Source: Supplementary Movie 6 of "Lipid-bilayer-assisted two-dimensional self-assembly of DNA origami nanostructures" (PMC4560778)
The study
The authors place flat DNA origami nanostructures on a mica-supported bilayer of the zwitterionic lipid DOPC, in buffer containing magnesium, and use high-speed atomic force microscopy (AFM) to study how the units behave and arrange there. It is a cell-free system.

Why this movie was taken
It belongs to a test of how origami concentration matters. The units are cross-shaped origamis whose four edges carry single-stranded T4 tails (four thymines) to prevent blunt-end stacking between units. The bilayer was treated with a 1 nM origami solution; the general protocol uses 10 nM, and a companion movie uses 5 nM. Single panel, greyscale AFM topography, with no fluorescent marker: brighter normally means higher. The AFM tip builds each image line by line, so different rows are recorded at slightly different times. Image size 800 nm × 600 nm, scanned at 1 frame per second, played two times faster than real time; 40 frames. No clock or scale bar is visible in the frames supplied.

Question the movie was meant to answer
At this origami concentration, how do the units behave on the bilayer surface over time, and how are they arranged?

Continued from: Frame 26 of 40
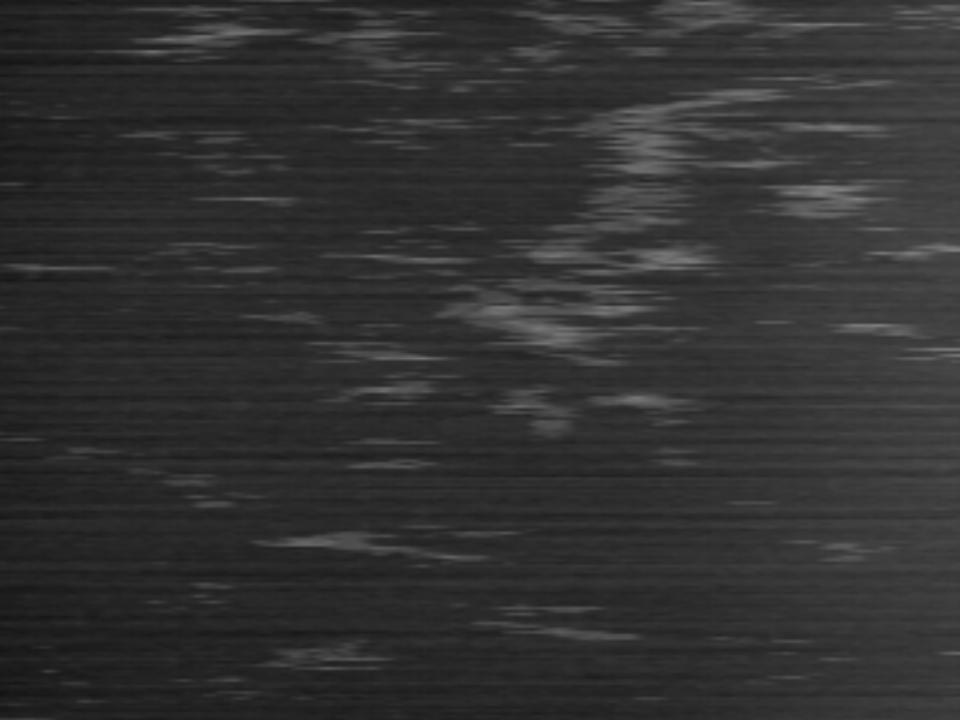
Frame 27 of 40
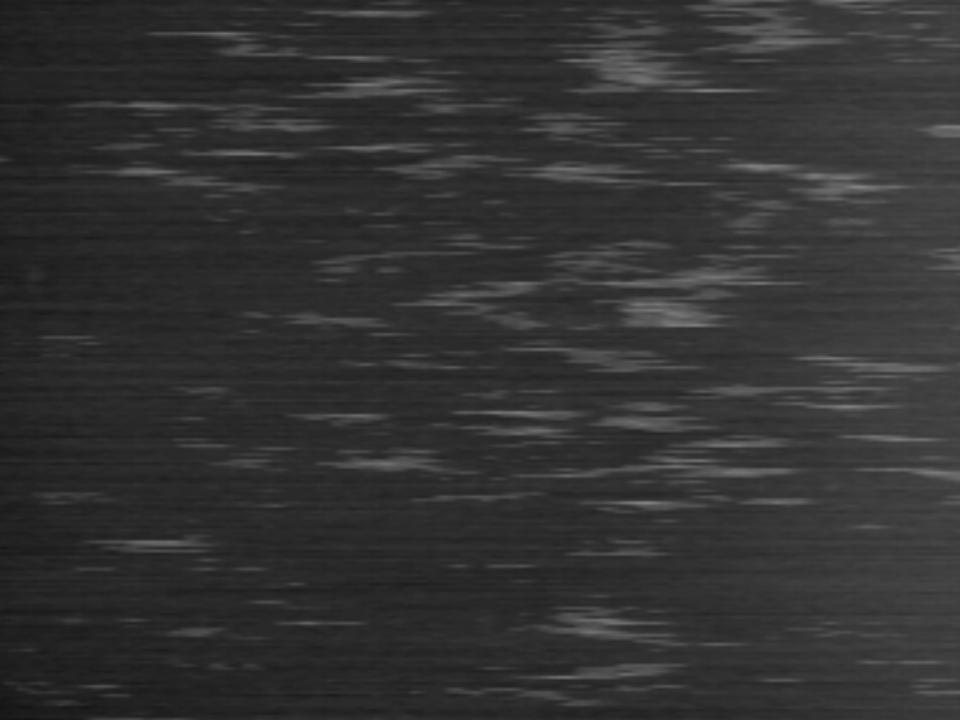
The origami unit that seemed slow right of centre does not stay so. Its broad, winding trace is replaced within one second by short, separate streaks, so any stronger magnesium contacts were probably transient. Most units now register for only a few scan lines at a time, as expected if they hop sideways or out of the tip's path between lines.

One exception lies right of centre: a compact patch about 80 nm wide holds nearly steady for some 0.04 seconds, then ends abruptly across its whole width. A unit probably paused there and then jumped away within a line or two, by diffusion, tip push or detachment. A patch lay within about 50 nm of this spot a second ago, but identity cannot be established.

Traces have reappeared across the centre-right and lower middle, which supports local fluctuation over sustained loss of DNA. Neighbouring traces share no regular spacing or orientation, so the units remain a dilute, mobile population without a lattice.

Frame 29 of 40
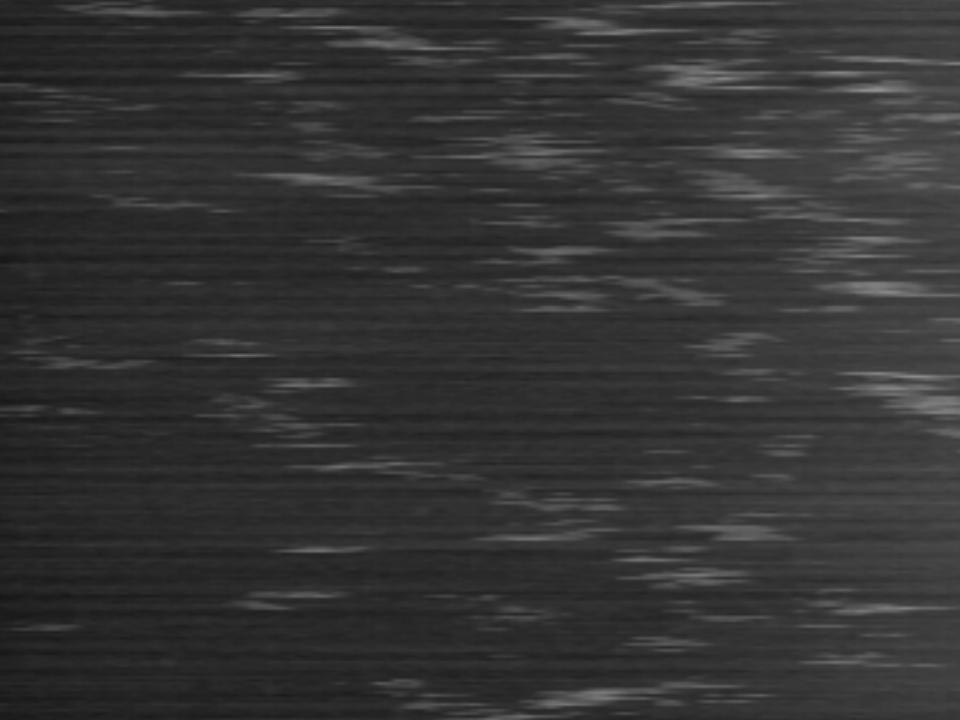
The origami units thin out and then return within two seconds, while remaining unordered. One second after the last note, the lower half of the bilayer held only a few traces and the right-centre below mid-height was nearly bare; a second later, traces again filled much of the right side. The rate at which traces lose overlap from line to line fits a typical mobility of about 0.03 to 0.1 µm² per second, so a free unit would travel roughly 0.3 to 0.6 µm in a second, a large part of the field. Units could therefore wander out and others in without leaving the membrane. Faint periodic banding also appears, and it is again the lower part that empties, so weaker tip tracking may have missed some units; exchange with solution cannot be excluded.

The compact patch that ended abruptly has left no anchored unit. A new broken trail left of centre shifts about 260 nm rightward in roughly 0.15 seconds. If one unit made it, that is around 0.2 µm² per second, a fast step within the spread of a random walk. Nothing cages these units into a lattice.

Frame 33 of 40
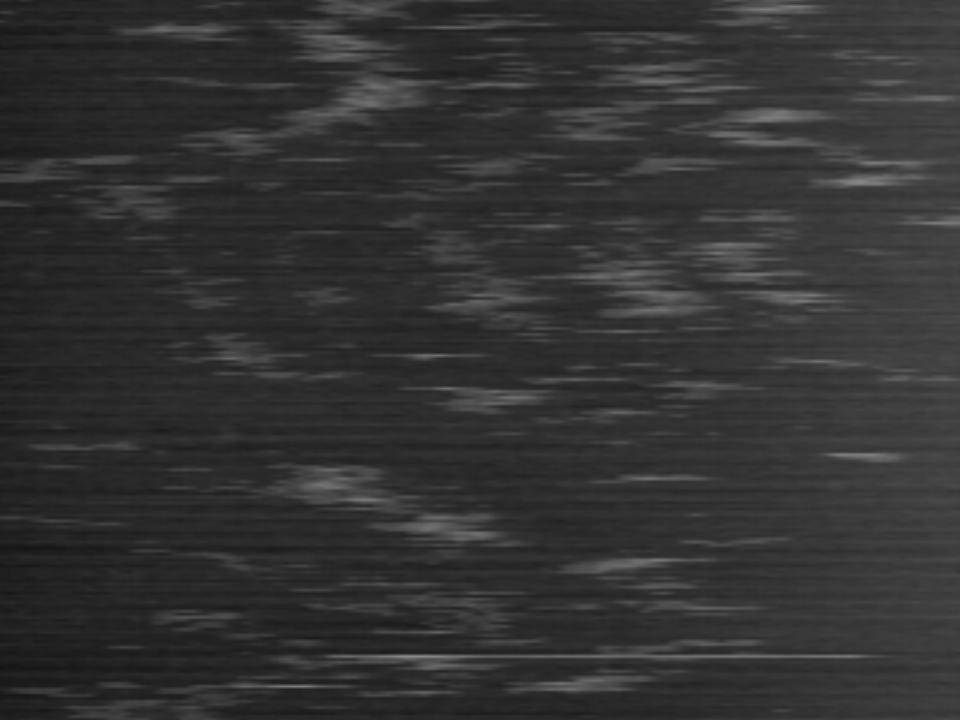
The origami units thin out, then gather again, and at the end several leave thicker trails, as if moving more slowly or meeting more often. The lower bilayer was nearly bare after one second, yet by the fourth traces fill much of it, so coverage still fluctuates without a trend.

Right of centre, three ragged patches now lie abreast, roughly 80 to 130 nm apart, about one cross width. The middle one nearly coincides with a patch from one second earlier, so a unit may have lingered or another may have taken its place. Mutual hindrance could contribute, but bare membrane nearby leaves room to escape and the flanking patches are new, so this is no lattice.

At the upper left-centre, one trail persists for about 0.2 seconds, then swings left by roughly 125 nm in 60 milliseconds. If one unit made it, mobility is near 0.1 µm² per second, within the earlier range. The isolated single-line streaks are probably tip disturbances rather than DNA chains.

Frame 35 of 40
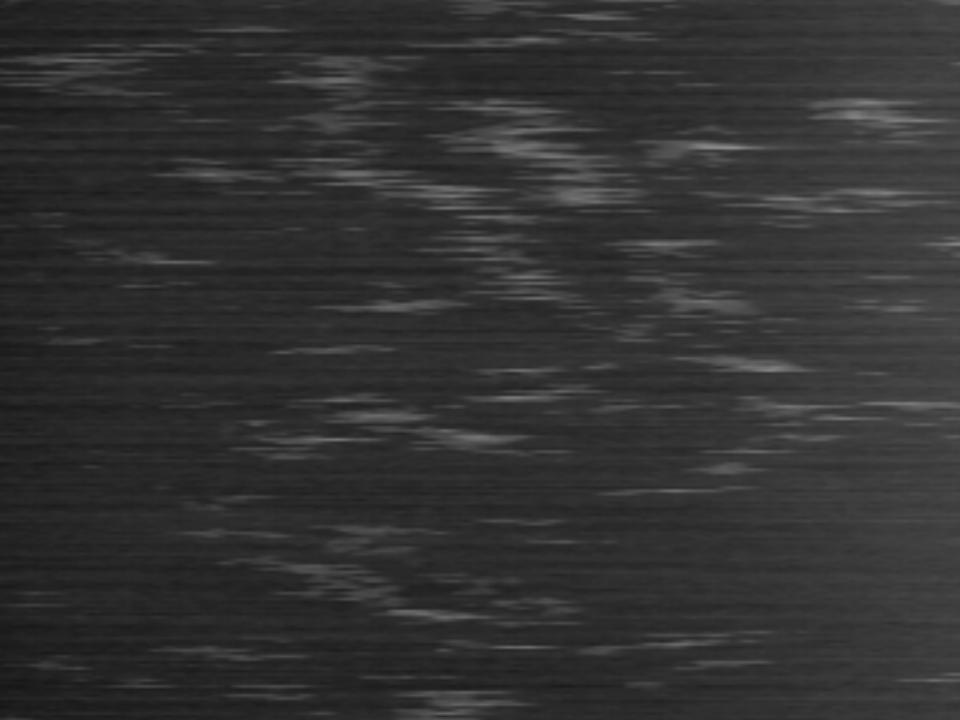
The origami units that lay three abreast disperse within one second, leaving almost bare membrane there, so mutual hindrance did not hold them. Traces become sparse across the bilayer for that scan, then return mainly above mid-height. This again fits exchange with the surroundings by diffusion, though uneven tip tracking, suggested by bright single-line streaks in the sparse scan, may have hidden some units.

During the sparse scan, one lower trace swings left by roughly 140 nm in about 40 milliseconds while a neighbour to its left moves right, so drift of the whole image cannot explain both. If one unit made the swing, mobility is again a few tenths of a µm² per second.

Now two broken trails in the upper middle run rightward, narrowing to about one cross width apart. The right-hand one shifts only about 75 nm in 0.12 seconds, perhaps a slower unit or one carried by tip drag. Neither trail was there a second ago, so this is probably another passing encounter, without lattice order.

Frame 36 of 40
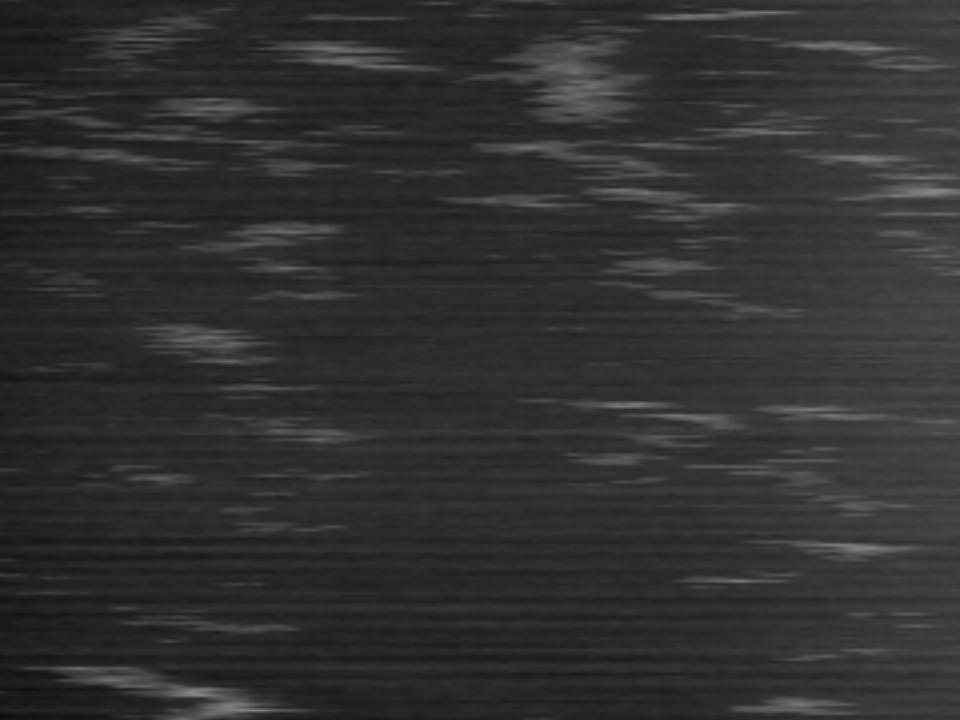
The two converging origami trails part or move on within one second, leaving a wide stretch of central membrane almost bare, so this was again a passing encounter. Traces now lie mostly along the two sides and the top. With no bonds or crowding to hold units in place, such a gap can open by diffusion alone, although missed or detached units could widen it.

At the upper middle, one unit probably lingered: a dense patch about 90 to 100 nm wide, matching a single cross, holds nearly in place for some 0.12 seconds. Its ragged edges suggest jitter rather than firm pinning. Just below, after a short gap, a trace appears slightly left and then works rightward by over 100 nm in under 0.1 seconds. This may be the same unit released, or another passing. At the lower left, a trail shifts about 115 nm in 50 milliseconds, giving roughly 0.1 µm² per second if one unit made it. Mobility is thus unchanged, and no lattice forms.

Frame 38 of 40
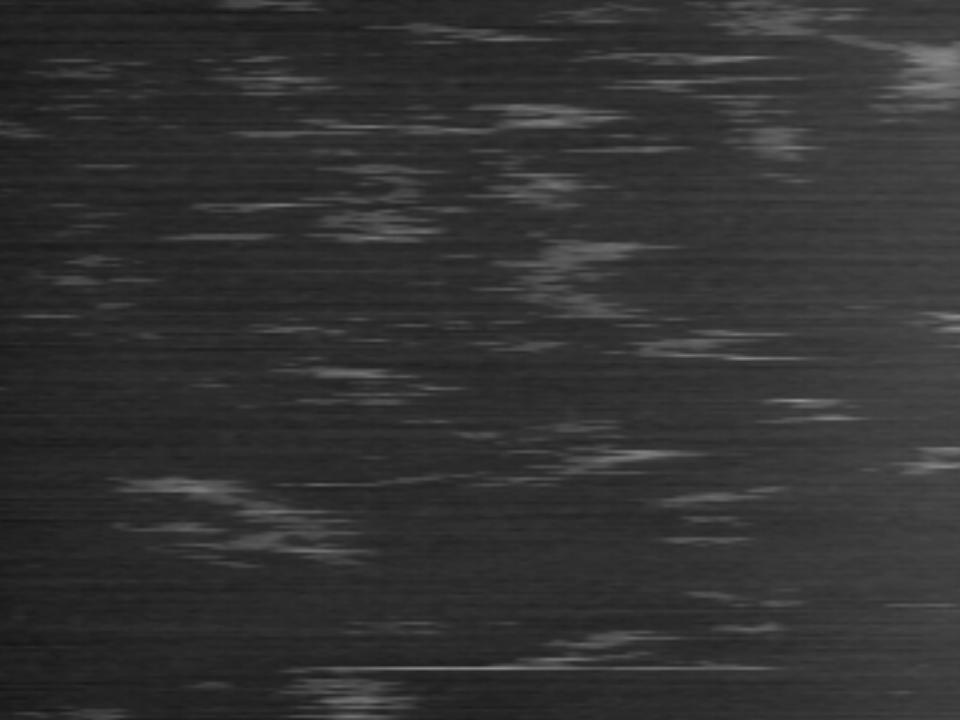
The origami units keep diffusing without order, and the one that lingered at the upper middle is gone after one second, so its hold was again brief. At the upper right, a new unit then leaves a broad trail, creeping rightward by about 50 nm in 0.2 seconds. One second later a similar patch lies nearby at the right edge, so a unit may have stayed in that area. However, a thin streak links this patch to another just above and to its left. If one unit hopped between them, it covered about 130 nm in 40 milliseconds, a few tenths of a µm² per second as before, so it could equally be a newcomer.

Near the centre, a probable single unit winds left and back right by only about 50 nm over 0.1 seconds, perhaps through transiently stronger magnesium contacts. More traces register now, refilling the sparse centre, which fits local fluctuation. No lattice forms.

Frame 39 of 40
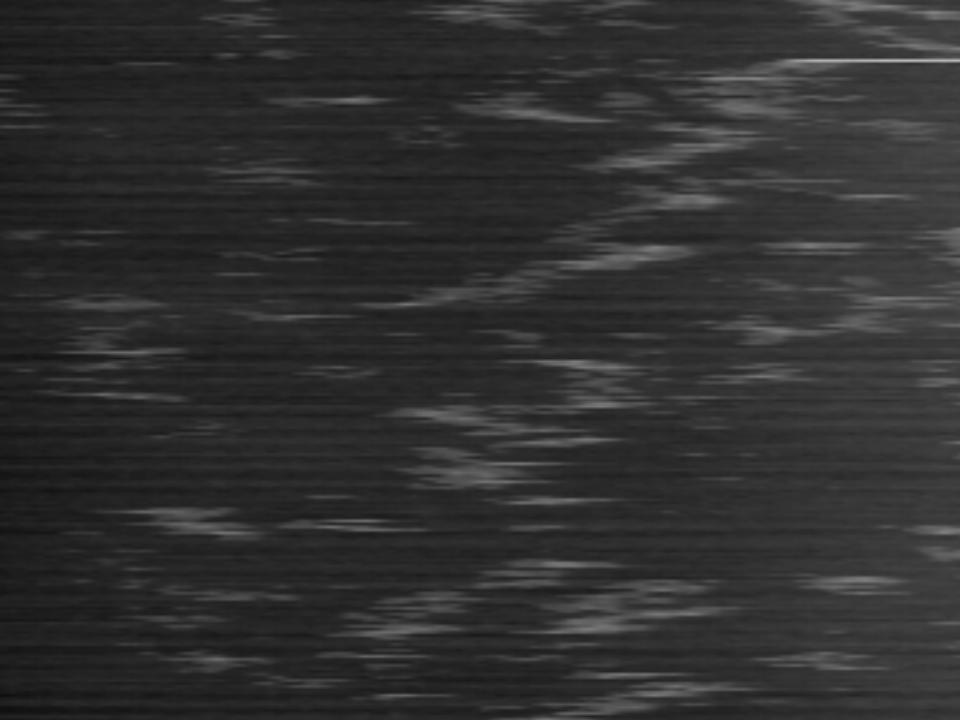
The origami units remain mobile and unordered, and one of them may now be caught on a long random walk. From the upper right toward the centre, a trail works leftward by roughly 330 nm in about 0.35 seconds, with two sharp rightward returns. Its last swing covers about 200 nm in 75 milliseconds, near 0.3 µm² per second if one unit made it, which is a fast excursion and not the typical rate. Gaps at the reversals mean that two or three units passing in turn could produce the same path. The tip may have started it: a bright single-line streak, the mark of a tip disturbance, crosses the upper right, and the walk begins at the streak's left end.

The unit winding slowly near the centre last second has left no anchored body there. At the upper right edge the broad patch has given way to a thin rightward trace, so neither was a lasting hold. Lower down, two broken trails slant left about 180 nm apart while a trace farther left runs rightward, so whole-image drift cannot explain them all. The spacing leaves bare membrane between units, with no lattice.

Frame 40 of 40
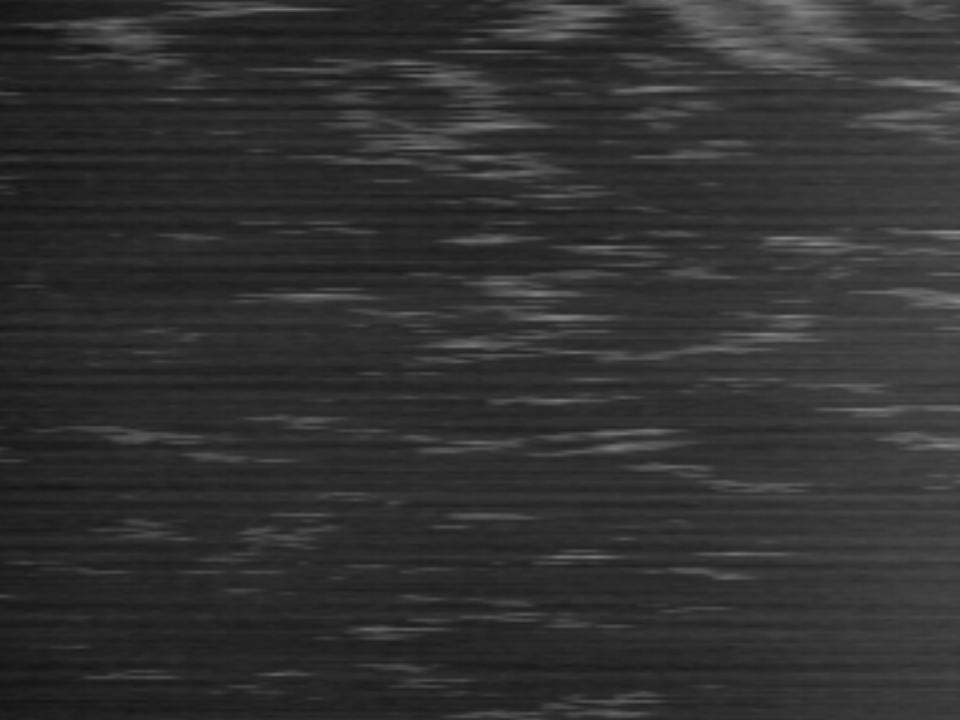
The origami units end the recording as they began it, mobile and unordered. The unit or units behind the long leftward walk have left no body along that path, which now holds only short, separate traces.

At the top right, a dense trail about 140 to 150 nm wide, broader than one cross, drifts rightward by only a few tens of nanometres in just under 0.1 seconds, probably a slower unit or two passing close together. In contrast, right of centre a thin trace swings left by about 140 nm in 50 milliseconds, near 0.2 µm² per second if one unit made it. At the upper left-centre, two traces curve around bare membrane and meet below. This is probably a passing encounter or one jittering unit, not an assembled ring.

Across these 40 seconds, the clearest holds lasted between about one and three seconds and pairings did not persist. At 1 nM, the membrane probably retains units without fixing them laterally, while coverage stays too low for crowding to impose a lattice. Tip pushing, uneven tip tracking and exchange with solution remain possible contributors.

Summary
Cross-shaped DNA origami units sit on a fluid, zwitterionic DOPC bilayer, held electrostatically through magnesium [PMC9268156]. The hold is probably weak: in other work, unmodified DNA duplexes bound gel-phase but not liquid-phase zwitterionic membranes when only cations could link them [PMC8154537]. T4 tails disfavour edge stacking, so ordering would need crowding.

Over about 40 seconds, units stayed mobile and unordered. They left streaks and jagged trails instead of stable cross outlines, and the pattern kept almost no memory from one second to the next. The loss of overlap between scan lines fits a typical mobility of about 0.03 to 0.1 µm² per second; the longest swings, a few tenths if single units made them, are fast excursions.

Brief holds interrupted this motion. One cross-like body was resolved at about 7–8 s and then left. Another body, one unit or a close pair, stayed at the upper left from 16 s to 18 s, then slid away sideways. Side-by-side traces at about 19 s, and three abreast at 32 s, were gone a second later.

From about 12 to 18 s the central membrane showed almost only fine flecks, too narrow for whole units. At 19 s the visible DNA roughly tripled and unit-wide traces returned. Coverage then fell back but stayed above the level of 4–18 s. At 39 s there was still no lattice.

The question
At 1 nM, the units move rapidly across the bilayer, pause only briefly and form no lasting arrangement. The movie answers this clearly at the population level: frames 1, 25, 35 and 40 show scattered, irregular traces, and frames 8–10 and 17–19 bracket two holds and their ends. Frames 20–21 and 33–35 show that apparent neighbours do not persist.

The companion 5 nM movie supports a role for concentration. About 78 crosses are resolved per field of the same size, roughly 75 nm apart, and the pattern is partly retained over 5 s, although it is lost within 40 s. Here raised signal covers only about 6% of the field. That movie was scanned five times more slowly, yet its units are resolved, so their motion is strongly hindered. Crowding is the likely reason; mobility was not varied independently of concentration. In this movie, individual free units cannot be followed between scans, and tip pushing, detachment and exchange with solution cannot be excluded.

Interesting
First, mobility seems uneven: most units move on within a scan, while two bodies held for about one to three seconds (frames 8–9 and 17–19). Transient magnesium clusters, bilayer defects or close pairing could cause this. Sure of the pauses, unsure of the cause. Vary magnesium, and map whether pauses recur at the same sites.

Second, visible DNA is about two and a half times denser at the top of the field than at the bottom, and both clear holds and several broad trails lie at the top (frames 8, 17, 25 and 40). Free diffusion should not favour one edge, so tip contact, or holding and dragging near a scan turnaround, probably shapes what is seen. Tip effects on molecular binding are established in high-speed AFM [PMC7496922]. The gradient is clear, its cause is not. Reverse the slow-scan direction, vary tip force, and compare with tip-free single-molecule fluorescence.

Third, visible coverage changes abruptly (frames 19–20) after seconds of flecks confined to the central strip (frames 13–19). Because the strip spans most of the scan height, a change in tip contact is the likelier cause, but lateral exchange or readsorption could contribute. Labelled origami under total internal reflection fluorescence, with a buffer wash to remove free units, would separate sliding, desorption and missed detection.

